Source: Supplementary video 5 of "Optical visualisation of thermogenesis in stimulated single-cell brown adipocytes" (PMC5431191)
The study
The authors test a small-molecule, temperature-sensitive fluorescent dye, ERthermAC, as a way to follow heat production in single cultured brown adipocytes, both mouse (WT-1 line) and human.

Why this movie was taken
It is the human-cell test of the dye. The cells are brown adipocytes differentiated in culture from hTERT-immortalised preadipocytes from human neck fat. They were stained with ERthermAC (red), which accumulates in the endoplasmic reticulum; in calibration on fixed WT-1 cells it was dimmer at higher temperature. Forskolin (10 µM), which directly activates adenylate cyclase and raises cAMP, was added; according to the methods this was about 5 min after imaging began, with medium equilibrated at 25 °C. Vehicle controls were filmed separately. Single panel, confocal microscope, 40× objective, one frame every 20 s for about 2 h; the printed clock (h:min:s) runs from 00:00:00 to 01:59:40. No scale bar is visible in the first and last frames.

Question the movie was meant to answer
Does ERthermAC fluorescence in individual human brown adipocytes change after forskolin, and if so, how, when and in which cells?

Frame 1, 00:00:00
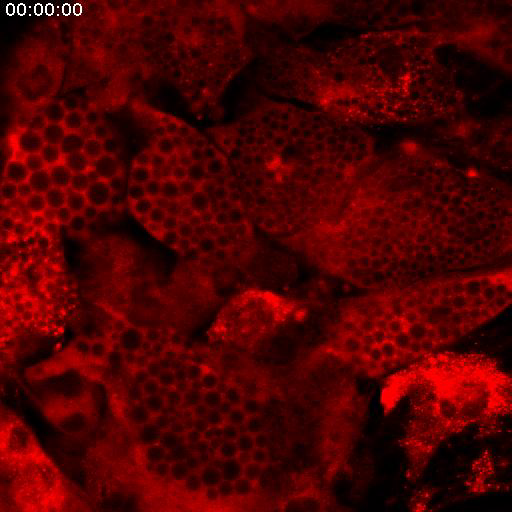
These are human brown adipocytes in a crowded culture, resting before forskolin, with their fuel still packed in many lipid droplets. ERthermAC marks the ER-rich cytoplasm threaded between the droplets, which exclude the dye and appear as round voids. Droplet size differs between neighbours: some cells hold large, tightly packed droplets, others many fine ones, and a few show hardly any, so they are probably less differentiated or cut at a different focal plane.

In brown adipocytes generally, cAMP activates PKA, which promotes lipolysis at the droplet surface. The freed fatty acids fuel mitochondria and activate UCP1, letting protons leak back across the inner membrane so that respiration yields heat rather than ATP. Forskolin will enter this pathway at adenylate cyclase, bypassing the adrenergic receptors. If enough heat reaches the ER, ERthermAC should dim.

Starting signal varies widely. Most droplet-filled cells are moderate, while one irregular cell bordering a gap is very bright and granular, perhaps from heavy dye uptake or stress. Dye load, ER content and focus all affect brightness, so a bright cell is not necessarily a cool one. The informative measure will be each cell's change from its own baseline, judged against vehicle controls, because bleaching or dye loss could also dim it.

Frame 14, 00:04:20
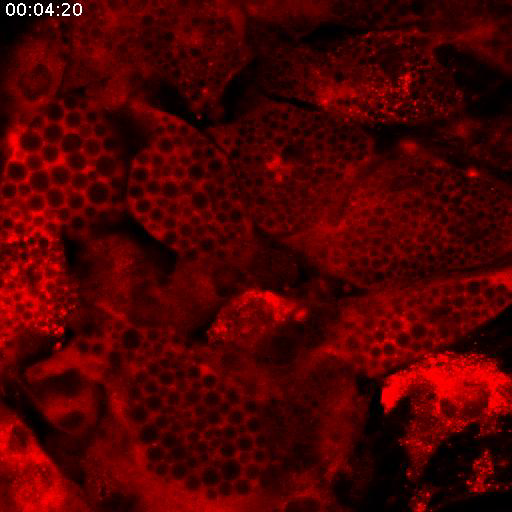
The adipocytes hold a steady resting state: over these four minutes no cell brightens or dims clearly beyond the flicker between frames, and the droplet-packed cells keep the same droplets in the same arrangement. Forskolin is due at about 5 min, so this is most likely still the pre-stimulus baseline, with cAMP low and, presumably, lipolysis and UCP1 activity too.

The stability is useful in two ways. ERthermAC is neither bleaching nor leaking fast enough to show by eye at this frame rate, although a slow loss over two hours remains possible. The differences between cells also persist, with the irregular cell by the gap still far brighter than its droplet-filled neighbours, which fits lasting differences in dye load or ER content better than brief bursts of heat. A steady signal shows no detectable change in ER temperature; it does not show that these cells make no heat at rest.

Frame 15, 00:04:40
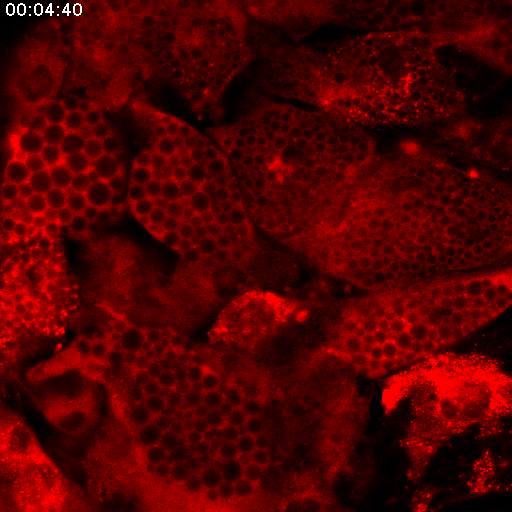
The adipocytes are disturbed slightly but all at once, at the moment forskolin is due, so this is probably the addition itself. Across these 20 seconds the field changes about twice as much as between any other neighbouring frames: ERthermAC rises by roughly 2-3% in the large-droplet cells and 6-8% in the elongated adipocyte and the lower fine-droplet cell, while a droplet-poor cell at the edge of the culture dims by about 5%. The droplets look crisper in places, but they are the same droplets in nearly the same positions, with only a tiny sideways shift.

A small change in focus as fluid enters the dish explains a step with opposite signs in different cells better than new droplets or a redistribution of ER. Slight cooling by the added medium would brighten the dye too, but should affect every cell in the same direction. No cell shows a loss of signal. That is expected so soon: cAMP has to build up, PKA has to drive lipolysis, and fatty acids have to reach UCP1 before any extra heat could dim the dye. From here each cell is better compared with its signal once this disturbance has settled.

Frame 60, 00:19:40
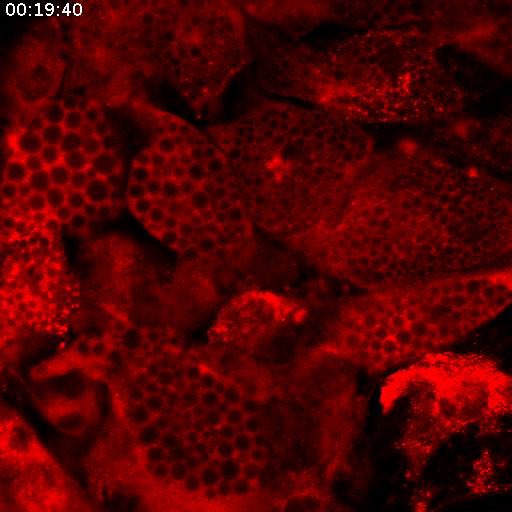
About 15 minutes after the scheduled forskolin addition, the adipocytes show no heat response that ERthermAC can detect. The elongated adipocyte and the two adjoining fine-droplet cells sit within about 2-3% of their signal at the time of addition. The large-droplet cells are a little brighter: about 3-4% in the upper one and the oval one, and 6% in the lower one and in a small round cell. The very bright cell is unchanged. Warming should dim the dye, so none of this points to heating. Slight thickening of the cells or a slow focus drift are likelier causes of the small rise, and bleaching is too weak to show.

In brown adipocytes generally, forskolin raises cAMP within minutes, so PKA and lipolysis are probably already active here. Heat may still be building, or escaping into the medium almost as fast as it is made. The large droplets keep their sizes and neighbours. That does not argue against lipolysis, because early fatty acid release could draw on a small part of such a large store.

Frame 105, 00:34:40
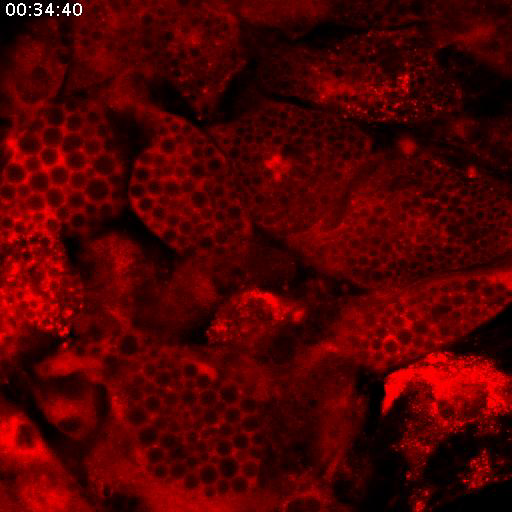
About half an hour after the scheduled forskolin addition, the adipocytes still show no shared heat response. ERthermAC is level in the elongated adipocyte and in the two adjoining fine-droplet cells, to within about 2%, and the lower large-droplet cell and the small round cell continue their slight rise. Small losses appear only elsewhere: about 6% in the small granular cell in the centre, 4% in the granular cell above the cluster and 3% in a bright cell at the edge of the culture. Dye loss, or cells slipping through the focal plane, could cause changes that small, so they are weak evidence for heat.

Slow local remodelling is clearer. In the bright fine-droplet cell, the regular droplet mesh becomes patchier, and a dye-rich strip at the edge of the lower large-droplet cell gradually lengthens. A dark groove also sharpens between two fine-droplet cells. ER and droplets shifting through the focal plane, or small changes in cell shape, probably explain these better than local temperature. The large droplets largely persist, so any lipolysis has not visibly emptied the main fat stores.

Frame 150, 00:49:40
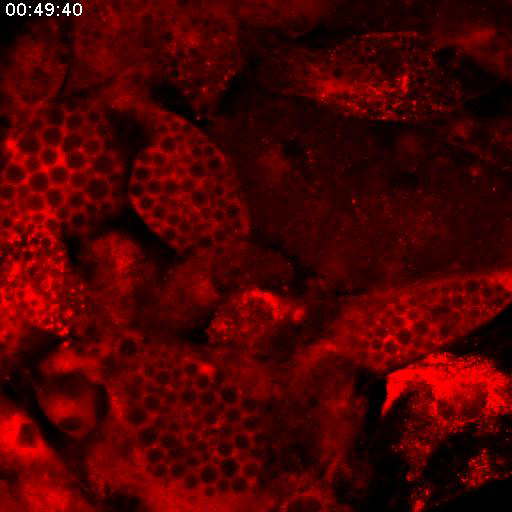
The two fine-droplet adipocytes undergo an abrupt, local change, while their neighbours do not. Their ERthermAC signal is near its earlier level until about 41 minutes, falls steeply from 42-43, and is down by 35-40% at 49:40, still sinking slowly. The upper cell leads and the lower follows by a little over a minute. The adjoining large-droplet cells and the elongated adipocyte keep their signal and sharp droplets, so bleaching or a whole-field focus shift cannot explain it.

A late switch to thermogenesis is a real candidate. In mouse brown adipocytes given isoproterenol, single cells waited 17 ± 10 min before a rapid mitochondrial pH rise, and ERthermAC then fell suddenly as mitochondria depolarised and the ER fragmented (PMC5518710). The lag here, near 37 minutes, is longer, but these are human cells and a different drug. Yet warming alone should dim the dye and leave the droplet voids outlined. Here the mesh and the groove between the cells blur away and the bright cluster softens, while a few voids already faintly visible stand out more. The ER has therefore probably also broken up or lost dye, or the cells have changed height. Droplet loss by lipolysis is possible but unproven, so this dimming cannot be read as temperature alone.

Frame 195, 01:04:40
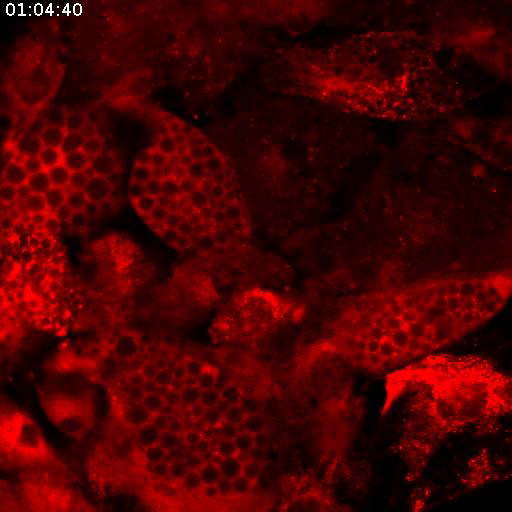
The two adipocytes that faded level off at about half their starting ERthermAC signal by about 54 minutes and now seem to be pulling apart. A dark cleft opens between them from about 52 to 55 minutes, then widens and lengthens until it is nearly as dark as the cell-free gaps. The cleft follows the dimming and lies only along their shared border, so retraction cannot explain why both cells dimmed throughout. It does show that the event changes cell structure or adhesion as well as signal.

The granular cell at the top of the field also fades and loses its outline, by about a quarter between 0:57 and 1:06, so these losses are staggered from cell to cell. By contrast, the large-droplet and oval adipocytes keep their signal and droplet pattern, and the elongated one only shifts its droplets and rounds slightly at its tip. By ordinary conduction, heat crosses a cell within milliseconds; even the slower relaxation reported inside heated cells takes only seconds (PMC13219429). A sharp difference between touching cells lasting many minutes would therefore be hard to sustain as a temperature difference alone, even if heating helped to start it.

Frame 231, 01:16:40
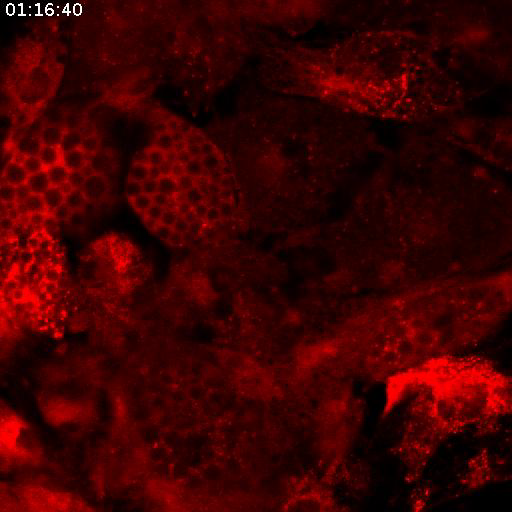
The sudden loss of ERthermAC signal is spreading through the culture cell by cell. The small granular cell in the centre fades into its surroundings from about 1:06, passing its midpoint near 1:09 and ending at about half its signal. The lower large-droplet adipocyte, which had slowly brightened by almost a fifth since the addition, holds until about 1:12, then loses about 30% and its droplet mesh by 1:16. The elongated adipocyte sags from about 1:07 and drops steeply with it, their midpoints less than a minute apart, its droplets blurring too. The bright fine-droplet cell, the small round cell and the very bright cell keep their signal, so uniform bleaching or global defocus is unlikely; the upper large-droplet cell has slipped by only about a tenth.

Most of these cells hold nearly steady and then drop within minutes, as if crossing a threshold. A delayed thermogenic switch could do this, but heat alone should not erase droplet outlines. ER break-up or dye loss, or a change in cell height, probably contributes. Fatty-acid overload, energy failure or light damage could be the trigger, but these are guesses. The oval adipocyte rounds up and retracts its lower tip while keeping its droplets, showing that cell shape can change before any collapse in signal.

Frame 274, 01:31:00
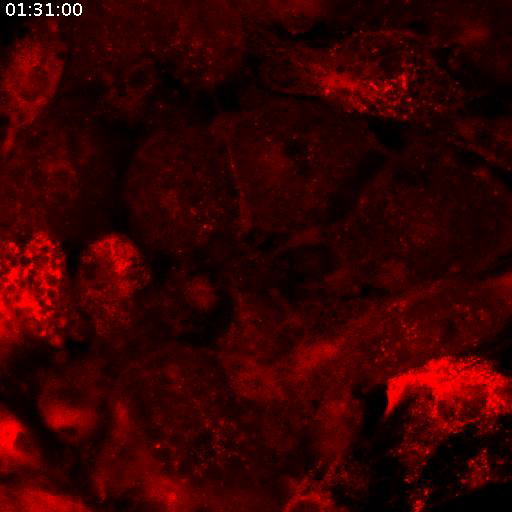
The last two well-preserved large-droplet adipocytes in the central cluster now lose about half of their ERthermAC signal, so the cell-by-cell transition has spread further. The oval cell slips from about 1:17 and passes its midpoint near 1:20:40. The upper large-droplet cell, which had been sagging slightly, passes its midpoint some 40 seconds later and keeps fading until about 1:28; neither recovers. Two touching cells changing almost together suggests a signal or stress shared between neighbours, though chance is possible with so few cells. The bright fine-droplet cell touching the upper one keeps its mesh, as do the small round cell's signal and the very bright cell's, so local causes still fit best.

The oval cell keeps roughly its outline and area as its droplet mesh disappears, so it has not simply collapsed. Loss or redistribution of ER dye, through ER fragmentation or membrane damage, fits better, leaving sparse puncta and a faint central patch, possibly the nucleus. A thin dye-rich line also becomes visible along its border with the first-faded cell, so part of the cell edge stays stained. Fading is in the direction expected for warming, and delayed thermogenesis may contribute. But low signal also hides unstained droplets, so their disappearance does not show that fat was consumed.

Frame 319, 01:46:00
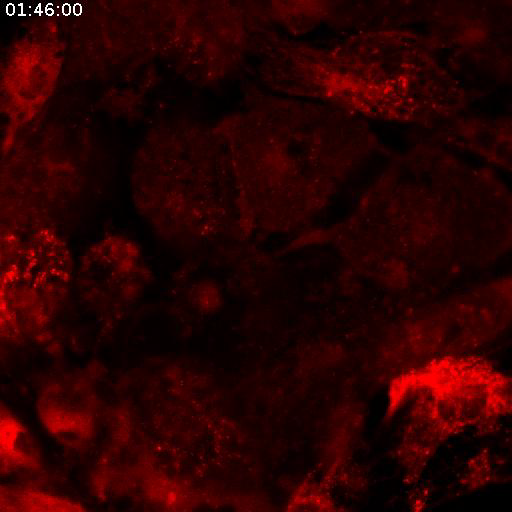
The transition now reaches cells that had held out beside the faded cluster, and it is as abrupt as before. A broad flat cell with few droplets, lying between the central cluster and the very bright cell, goes first: its ERthermAC falls by more than half between about 1:34 and 1:41. The already faded elongated and granular cells take a second step down at the same time, probably because this flat cell overlaps them in the optical slice. The small round cell follows at 1:38-1:43, after brightening by about a fifth since the start. The bright fine-droplet adipocyte follows at 1:37-1:45, with its midpoint within about a minute of its small round neighbour's.

Both halves of the fine-droplet cell lose about 40-45% of their signal at nearly the same time, but the lower half turns to haze while the upper keeps broken, bright strands. A whole-cell fall is compatible with warming; this rearrangement of the mesh is not explained by it. ER fragmentation with dye release fits, and the ER also fragmented when mouse brown adipocytes were activated (PMC5518710), so fragmentation and thermogenic activation need not exclude each other. Tilting or movement through the focal plane could look similar.

The faded large cells keep a low plateau and recognisable outlines, so they have not simply disintegrated. The very bright cell and the granular cell above the cluster largely hold their signal, so susceptibility still differs between cells. Vehicle controls are needed to tell whether forskolin drives this or prolonged imaging stress does.

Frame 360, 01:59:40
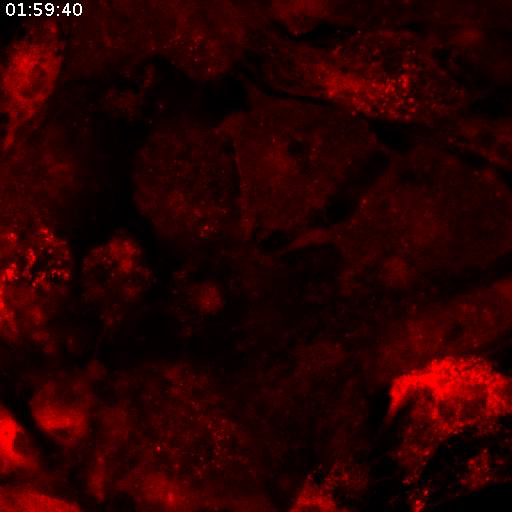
The culture has largely settled into its late state. The faded adipocytes hold their low plateau with recognisable outlines, and none regains its ERthermAC signal over nearly 14 minutes. The fine-droplet cell at the edge of the faded cluster keeps losing signal slowly: its lower half dims by a further fifth, while the strands at its upper end break up and shift around dark gaps. A small rounded cell below it moves toward its bright neighbour, mostly in the last few minutes, narrowing the cleft between them. The very bright cell and the granular cell above the cluster stay bright, and a droplet-poor cell at the edge of the culture ends about 20% brighter than it began, so bleaching is not general.

Over two hours, then, most droplet-filled adipocytes dim by about 40-70%, each in its own few minutes, from about 41 minutes onward. That is the direction expected if UCP1-driven heating reached the ER, and cells could differ in when they respond. The size is harder to explain: a related ER dye lost 3.9% per °C (PMC4204065), and noradrenaline warmed mouse brown adipocytes by about 1.25 °C (PMC5635136), so ordinary warming would probably account for only a small part. ERthermAC and this display may scale differently, and a lasting plateau fits sustained heating or lasting dye loss. Vehicle controls and a reversal test, such as blocking respiration, would help.

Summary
In brown adipocytes generally, forskolin raises cAMP, PKA drives lipolysis, and fatty acids activate UCP1, so mitochondria release heat. ERthermAC reports the ER around the droplets and should dim as it warms. Here the cells held a stable signal, were briefly disturbed at 4:40, probably by the addition, and then stayed level or brightened slightly until about 41 minutes. The adjoining fine-droplet pair then dimmed steeply (about 42-50 min, levelling by 54), and a cleft opened between them by 55 min. Others followed: the top granular cell (0:57-1:06), the small granular central cell (midpoint 1:09), the lower large-droplet and elongated cells (1:15-1:16), the oval and upper large-droplet cells (1:21), a flat droplet-poor cell (1:36), and the small round and bright fine-droplet cells (1:41-1:42). These cells stayed dim, and their droplet mesh vanished while many outlines remained. The very bright cell and the upper granular cell largely kept their signal, and an edge cell brightened. Delayed heating may contribute, but loss or redistribution of ER dye probably does too.

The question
Partly answered. ERthermAC does fall in individual human brown adipocytes: most droplet-filled cells dim by about 40-70% after a lag of at least 35 minutes from the addition, mostly within minutes each and without recovery. The 0:19:40 frame shows no dimming, 0:49:40 the first pair dim beside intact neighbours, and 1:31:00 and 1:59:40 the widespread plateau. Retained signal in other cells argues against uniform bleaching or defocus. The direction fits warming, and the delayed, cell-by-cell drop resembles activation in mouse brown adipocytes, where ERthermAC falls suddenly as mitochondria depolarise and the ER fragments (PMC5518710). In companion movies of this paper, isoproterenol-treated mouse cells dim in the same staggered way, and human cells given forskolin lose mitochondrial potential, some abruptly at about 50-65 min, while others hold. However, the fall is much larger than expected from about 1 °C (PMC5635136) with a related dye's 3.9% per °C (PMC4204065), droplet contrast disappears as well, and no vehicle movie was available. The movie alone cannot attribute the fall to forskolin, or to temperature alone.

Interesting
1. Each cell drops abruptly, but touching neighbours often drop together: the fine-droplet pair, the oval and upper large-droplet cells, and the small round and bright fine-droplet cells each pass their midpoints within about 90 seconds. A local signal shared between cells, or a local stress, could do this. The staggering is clear; coupling is a guess from few pairs. Image membrane potential and cytosolic calcium alongside ERthermAC, then block respiration, lipolysis or gap junctions.

2. Droplet-rich cells seem more susceptible, while the very bright, droplet-poor cell is spared and a droplet-poor cell at the edge brightens. Differentiation, UCP1 content or fatty-acid load could explain this. Confidence is low: few cells are visible, the very bright cell is partly saturated, a flat droplet-poor cell also faded, and the upper granular cell, which holds small droplets, did not. Stain the same cells afterwards for UCP1 and neutral lipid.

3. Droplet voids vanish, leaving puncta within preserved outlines, and a cleft opens between two dim cells. ER fragmentation, dye release or retraction could do this. Real structural change is fairly likely; its nature is uncertain. Add a genetically encoded ER marker, a lipid dye and a membrane-impermeant dye, and take z-stacks.

